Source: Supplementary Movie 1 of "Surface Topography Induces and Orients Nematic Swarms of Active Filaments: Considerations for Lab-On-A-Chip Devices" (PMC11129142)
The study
The authors etch shallow features into glass coverslips, coat them with heavy meromyosin motors, and film actin filaments driven over the surface by the motors once ATP is added. This is a reconstituted gliding assay with proteins purified from rabbit skeletal muscle; there are no cells. They vary trench spacing, trench shape and ATP concentration.

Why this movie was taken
It shows filaments at high surface density on straight parallel trenches about 200 nm deep, with spacing H = 20 µm. Filaments are shallowly confined and can climb out of and re-enter the trenches. Actin is labelled with phalloidin-Alexa Fluor 647, shown in green; brighter means more actin. Single panel, fluorescence, 100× oil objective. The trenches are not marked in the frames. The ATP concentration for this movie is not stated. The printed clock runs from 00:00 to 00:20, probably minutes:seconds (units not given). Scale bar 20 µm.

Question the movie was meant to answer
How are dense gliding filaments distributed, oriented and moving on a surface with parallel trenches, and does this change over time?

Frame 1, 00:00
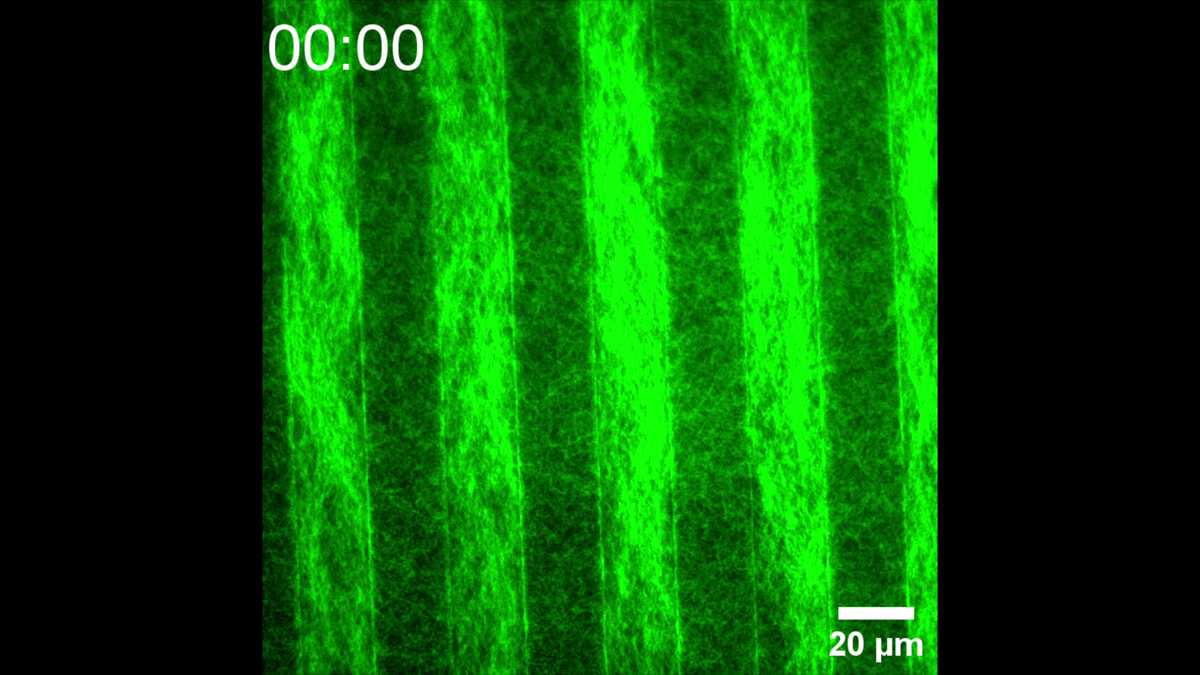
Here purified muscle proteins convert ATP into filament motion. Heavy meromyosin, the two-headed fragment of myosin II, is fixed to the glass, and its heads bind actin briefly, stroke and let go. Each head is attached for only a small part of its cycle, so many must share a filament to keep it gliding, pointed end leading. In other dense gliding assays, repeated collisions align neighbouring filaments. This experiment asks whether 200 nm steps, shallow enough to cross, can bias that collective motion.

The filaments are already strongly sorted: actin is crowded into parallel bands roughly 20 µm wide, where its streaks run mostly along the band, while the strips between hold a sparser, more randomly oriented mesh. The bands are probably the trenches, although the frame alone cannot say which level is which. Thin, straight actin lines follow many borders, as expected if walls deflect filaments and steer them along the edge. Density also varies within bands, with packed patches beside looser ones.

Such order at clock zero suggests gliding began before recording, though uneven motor or filament binding on etched glass could also produce the density contrast. A still image shows alignment, but neither speed nor filament polarity.

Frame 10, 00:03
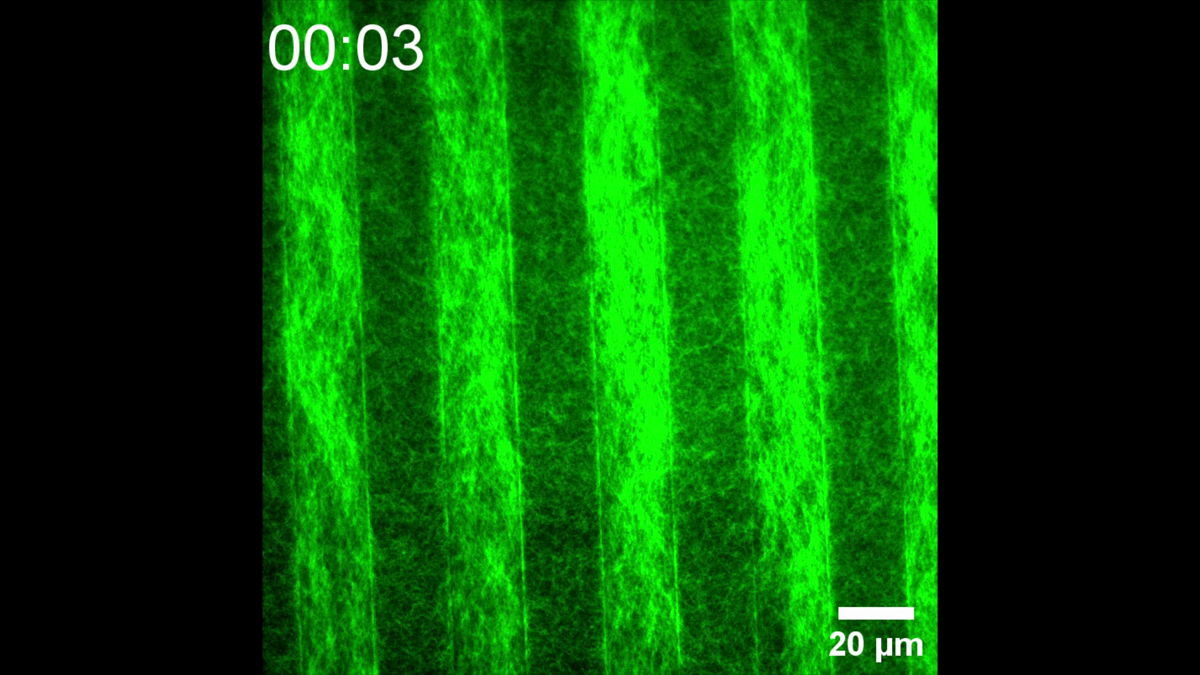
The motors are driving actin both ways along the bands while the overall partition holds, so this is a moving steady state rather than a frozen pattern. Within the first three bands, fine streaks shift in opposite directions at once, each at about 2.3 µm per second if the clock counts seconds, and neither direction dominates. Because a filament glides pointed end first, both polarities must share a band: the actin is aligned but not sorted by polarity. Dense actin on skeletal muscle myosin has been reported to stream in both directions elsewhere [PMC12867714].

Some dense patches stay roughly in place while their internal texture changes, as expected if filaments pass through them from both ends. This traffic argues against the bands being just actin stuck to etched glass, though uneven motor binding could still contribute. In one band an oblique stream still runs into the border, where filaments are probably turned along the wall. The border lines keep their positions, but some gain gaps or brighter segments, suggesting successive filaments use the same edge. Few filaments appear aligned in the sparse mesh, and individual crossings cannot be followed.

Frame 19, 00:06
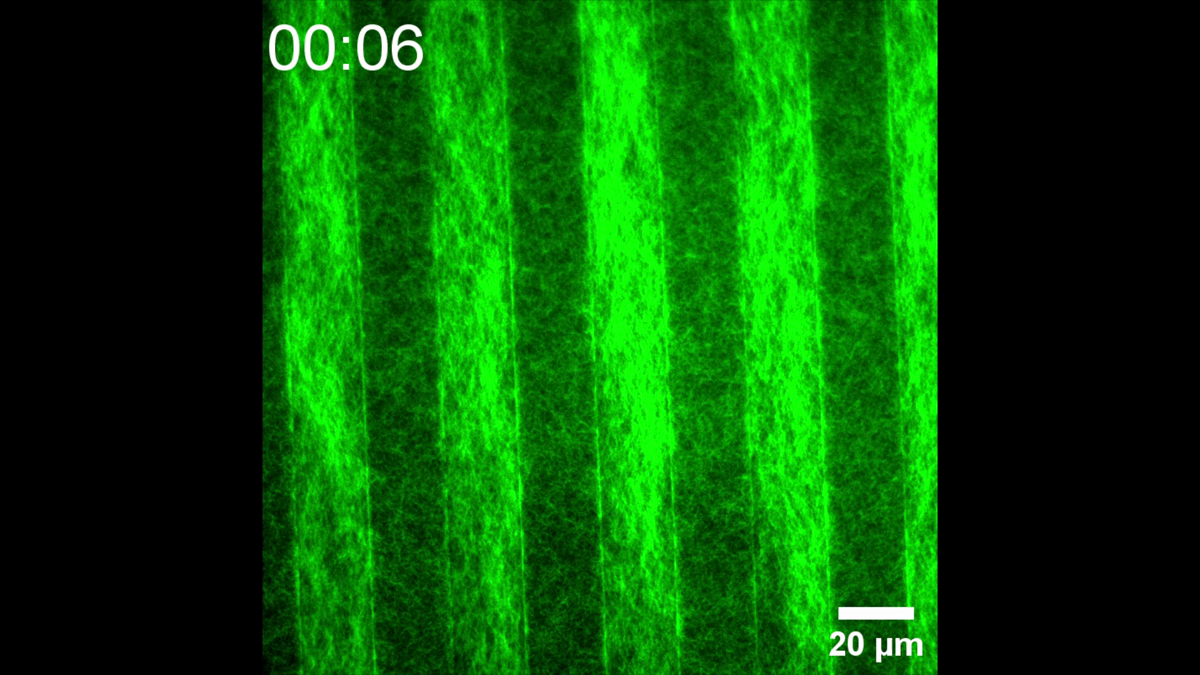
The motors keep remodelling actin inside the bands without shifting the partition between bands and mesh. The clearest change is in the second band. A lobe of dense actin had been leaning against one wall below the main patch, and it thins over this interval. Below a fairly abrupt density step, a looser, more even network remains. In the neighbouring outer band, the oblique stream thins where it meets the opposite wall but keeps its route, so fewer filaments probably reach that end for now.

The dense core of the second band stays within about a micrometre of its place even though its streaks change. At the gliding speed of about 2.3 µm per second, a single coherent stream would have carried it roughly 7 µm, so the core is better explained as a standing crowd that filaments enter and leave in both directions. A spot where motors hold or slow some filaments could add to it.

Border lines still mark the same edges, consistent with repeated guidance there. The mesh remains sparse and largely disordered, and no crossing can be traced.

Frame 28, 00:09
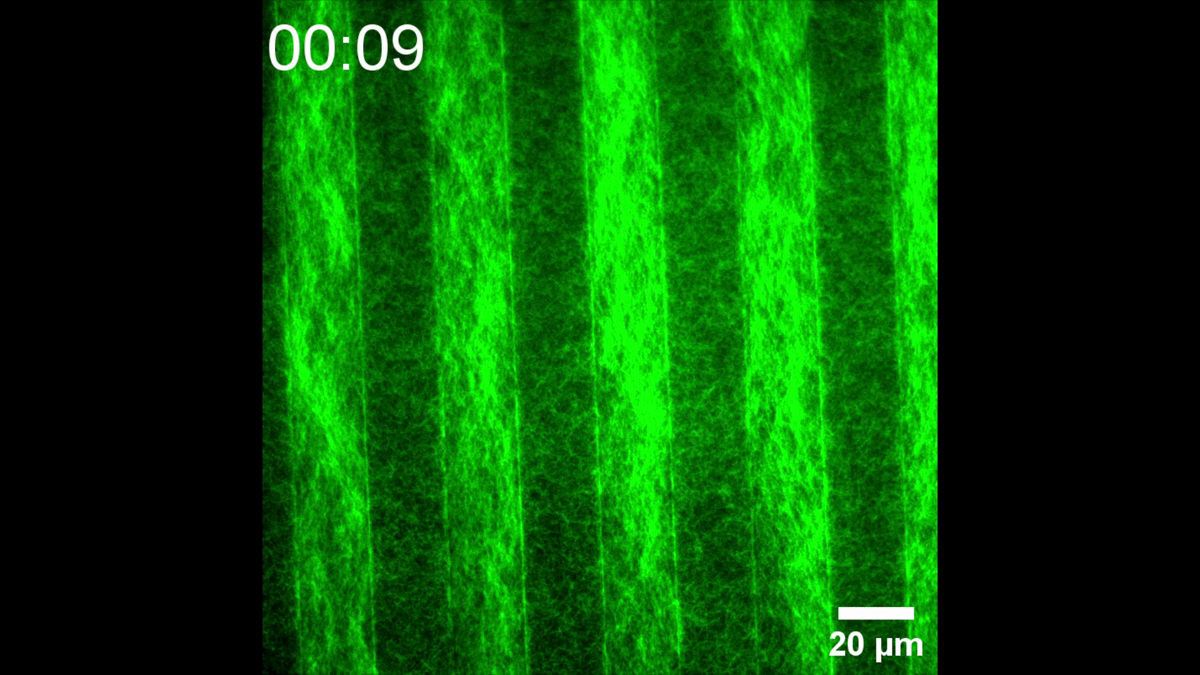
The motors are now sorting actin into denser and looser zones inside the bands, without moving the borders. In the outer band beside the second one, the oblique stream again reaches from one wall toward the other. It stands out more clearly as the actin above it thins and a separate patch gathers near the far wall. A route that lasts while its streaks change is probably a lane refilled by new filaments, with collisions turning newcomers into line.

In the second band the core stays put, but the abrupt density step below it has softened into a more gradual decline, so that boundary was not fixed by the glass. In the fourth band, dense actin collects against one wall near its lower end while the region just above loosens slightly.

Border lines persist and the mesh stays disordered, so guidance remains strongest inside the bands and at their walls. Streaks still shift both ways along the bands, which keeps them without a clear net polarity.

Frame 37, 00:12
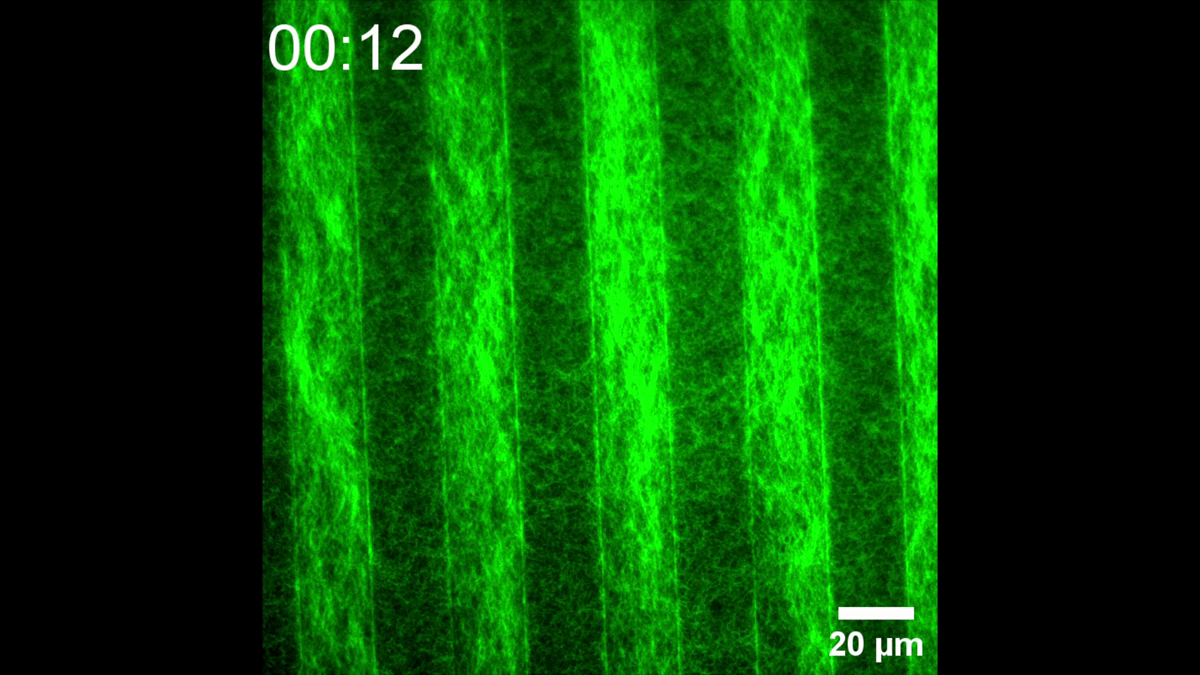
Gliding keeps reshaping the lanes while the whole field slowly fades. The third band's nearly solid region now shows separate streaks with gaps, but this is mostly a change in visibility. The band began too bright for the display to resolve, and all bands and the mesh have lost roughly a tenth of their signal since the start. Relative to the rest of the field, the band's upper and middle parts have not lost actin, so the fading is probably bleaching, or filament loss spread evenly over the surface.

The real rearrangements are local. In the fourth band, actin stays dense in the lower patch against its wall, while denser strands higher up frame an actin-poor gap. In the first band, the oblique lane persists, and its far end fills and curves more clearly toward the wall, turning parallel to it. This supports a repeatedly refilled lane, with collisions and the wall probably bending incoming filaments into line.

Beside the third band, a few curved strands in the mesh meet the border, possible entry or exit points, though no crossing can be followed. The borders hold, and streaks still shift both ways along the bands.

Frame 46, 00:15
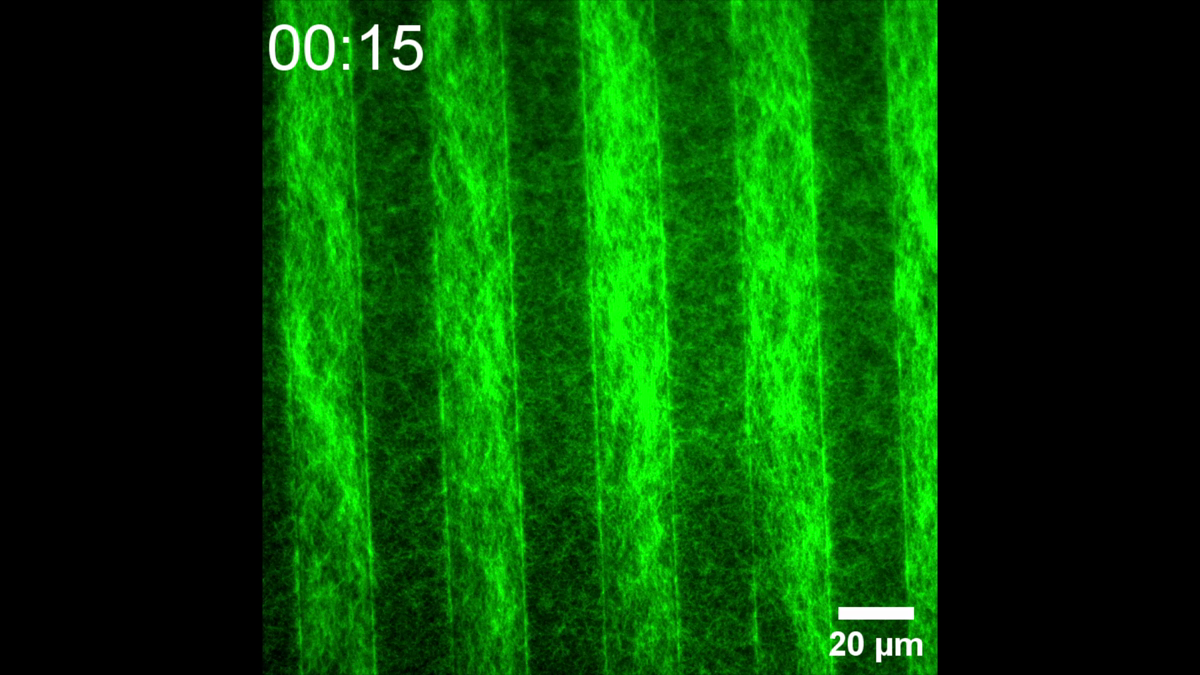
The motors keep redistributing actin along the bands on top of an even, steady fading of the whole field. The clearest gain is in the fifth band, where actin builds up against the inner wall and leaves an abrupt drop in density below. In the fourth band, the compact wall patch spreads along the wall, and the region just above it thins. The third band holds its share of actin from end to end. These neighbouring gains and losses show filaments bunching, probably where paths converge or slow, and then dispersing. They do not rule out bleaching, which most simply explains why bands and mesh dim together.

The fourth band's lower end is informative: much of its interior beside the opposite wall is almost as sparse as the mesh, yet a thin actin line still marks that border. The line is therefore not just the edge of a crowd, which strengthens the case for guidance by the wall itself.

The first band's oblique lane persists, while the curved strands beside the third band are no longer distinct, leaving crossings unproven.

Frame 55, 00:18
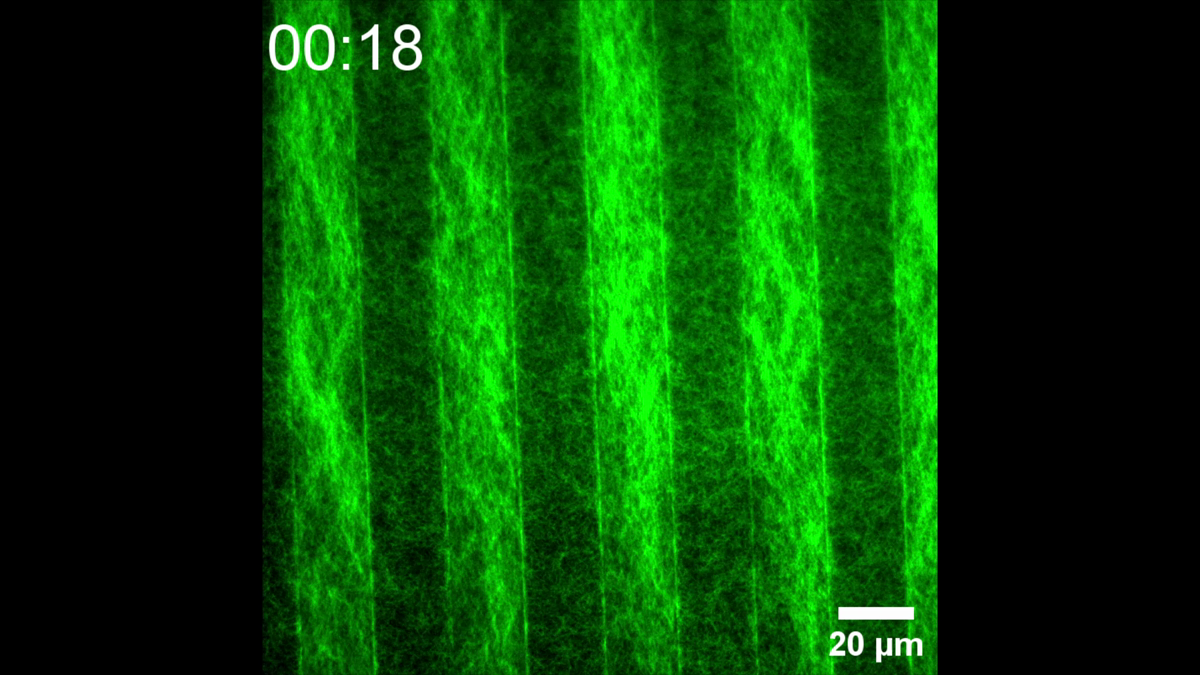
Collisions and wall guidance seem to be drawing actin into lanes that split and rejoin. In the fourth band, denser strands now frame two elongated, actin-poor gaps, one beside a thickening streak along the wall and one farther down between strands that meet in a V. The density pattern around the gaps has shifted by less than about a micrometre since 00:15, whereas a single stream at about 2 µm per second would have carried it 6 to 7 µm. Traffic in both directions, through routes continually refilled by new filaments, fits better.

In the first band, the long-lived oblique lane has a clear branch from the opposite wall, forming a Y. Without following single filaments, this junction could be where streams merge, divide or pass through each other.

The fifth band's inner-wall crowd begins to disperse and its abrupt density step fades, supporting temporary bunching over fixed adhesion there. The third band's core persists, so local slowing or uneven motor density remains possible there. Borders and disordered mesh hold; crossings remain unresolved.

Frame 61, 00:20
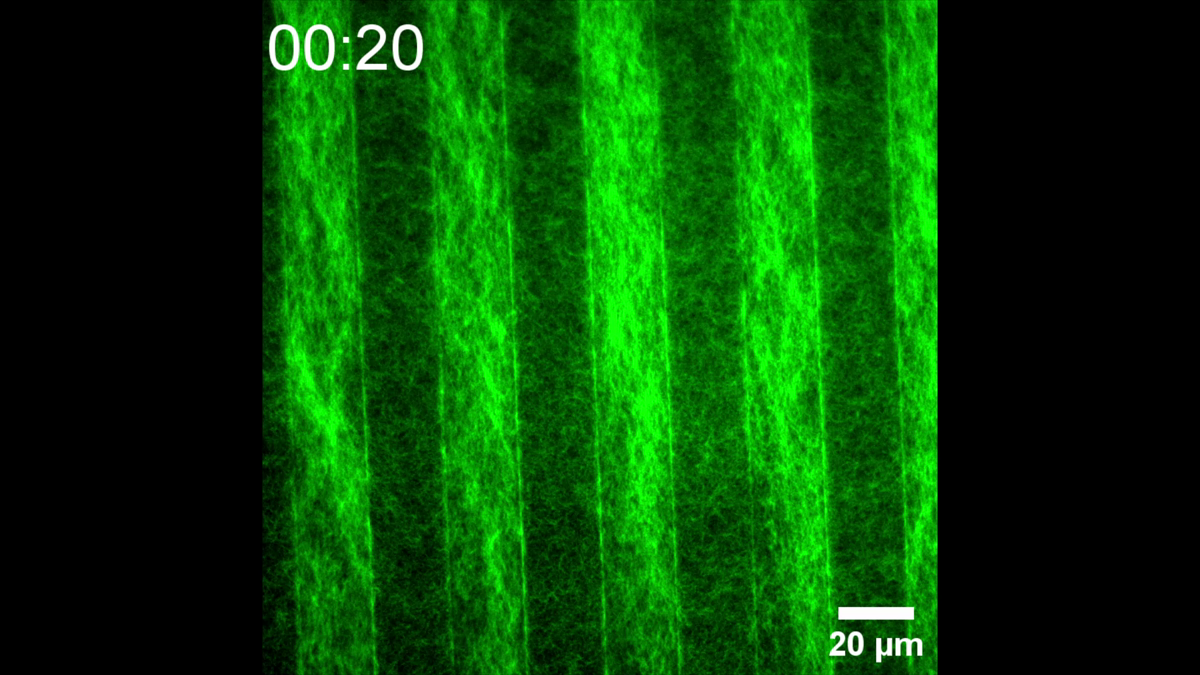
The motors are blurring some of the newest lanes while older routes survive, so lanes differ in lifetime. In the fourth band, filaments fill much of the lower actin-poor gap and the V below it blurs into a broader streaked sheet, while the upper gap starts to narrow. The lower gap closes roughly in place, which fits filaments entering from several sides better than a single stream carrying it away. The first band's Y remains: the branch from the opposite wall still joins the oblique lane, and the junction stays dense, probably because incoming filaments keep feeding both arms.

The third band's core still persists although streaks pass both ways along that band, so it is a standing crowd; uneven motor density there remains possible.

Across the movie, actin stays concentrated and mostly aligned in the bands, with lines along their walls and a sparse, disordered mesh between. The partition is therefore steady while filaments of both polarities glide through it at about 2 µm per second. The whole field also fades steadily, probably by bleaching, without the bands giving way to the mesh. Whether filaments crossing the shallow walls maintain the partition remains unresolved.

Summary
Surface-bound heavy meromyosin spends ATP to glide actin, and collisions between filaments, together with trench walls, probably organise that motion. At 00:00 actin was already sorted into dense, mostly aligned bands about 20 µm wide, separated by a sparse, disordered mesh, with thin actin lines along many borders. This layout held to 00:20. Inside the first three bands, streaks shifted both ways along the band at about 2.3 µm per second, taking the clock as minutes and seconds, so filaments of both polarities share a band. Dense patches barely moved meanwhile, so they are standing crowds that filaments pass through. At 00:15 actin gathered against the fifth band's inner wall, then began to disperse by 00:18. At 00:18 the fourth band held actin-poor gaps framed by strands, and the lower gap had largely filled by 00:20. The first band's oblique lane lasted throughout and had gained a Y-shaped branch by 00:18. Bands and mesh all dimmed steadily, by about 15 to 25%, which is probably bleaching, although even filament loss could contribute. The apparent opening of the third band into streaks is mostly this dimming in an overexposed region.

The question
The movie answers most of this. Every frame shows actin concentrated in bands and mostly aligned along them, with edge lines and a disordered mesh between. Motion in the bands is two-way, without a clear net direction; in the mesh, no shared direction was found. Over time, the partition stays steady from 00:00 to 00:20, while lanes and patches reorganise within it and show no move toward uniform coverage. Sorting began before recording, so its origin is unseen. No filament was followed climbing a wall, and the frames do not prove which strips are trenches.

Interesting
1. Actin slants the same way in the first four bands, on average 2 to 4° from the walls, but not in the fifth. Handed turning by the motors is unlikely to explain it, because single filaments on rabbit skeletal myosin II run nearly straight [PMC12867714]. Inflow during filling or uneven coating could. Confidence is moderate for the slant, low for cause. Test by reversing the filling direction and tracking sparsely labelled filaments on flat glass.

2. A thin actin line persists along the fourth band's wall beside an actin-poor zone. Similar lines mark the walls in the authors' 40 µm-spacing movie, where there is no dense band, and in their varied-ATP movie they remain after the bands disperse. Filaments probably reuse the edge, since much of the fine detail along the lines changes within a few seconds, but some may be stuck. Test with two-colour filaments, photobleaching a segment, and a no-ATP control.

3. The third band's dense core stays in place while filaments stream both ways along that band. Opposing traffic could form a jam, or motors there could be denser or damaged and hold filaments. Confidence is high for persistence, low for cause. Test by mapping labelled motors, tracking polarity-marked filaments, and removing inactive motor heads beforehand.

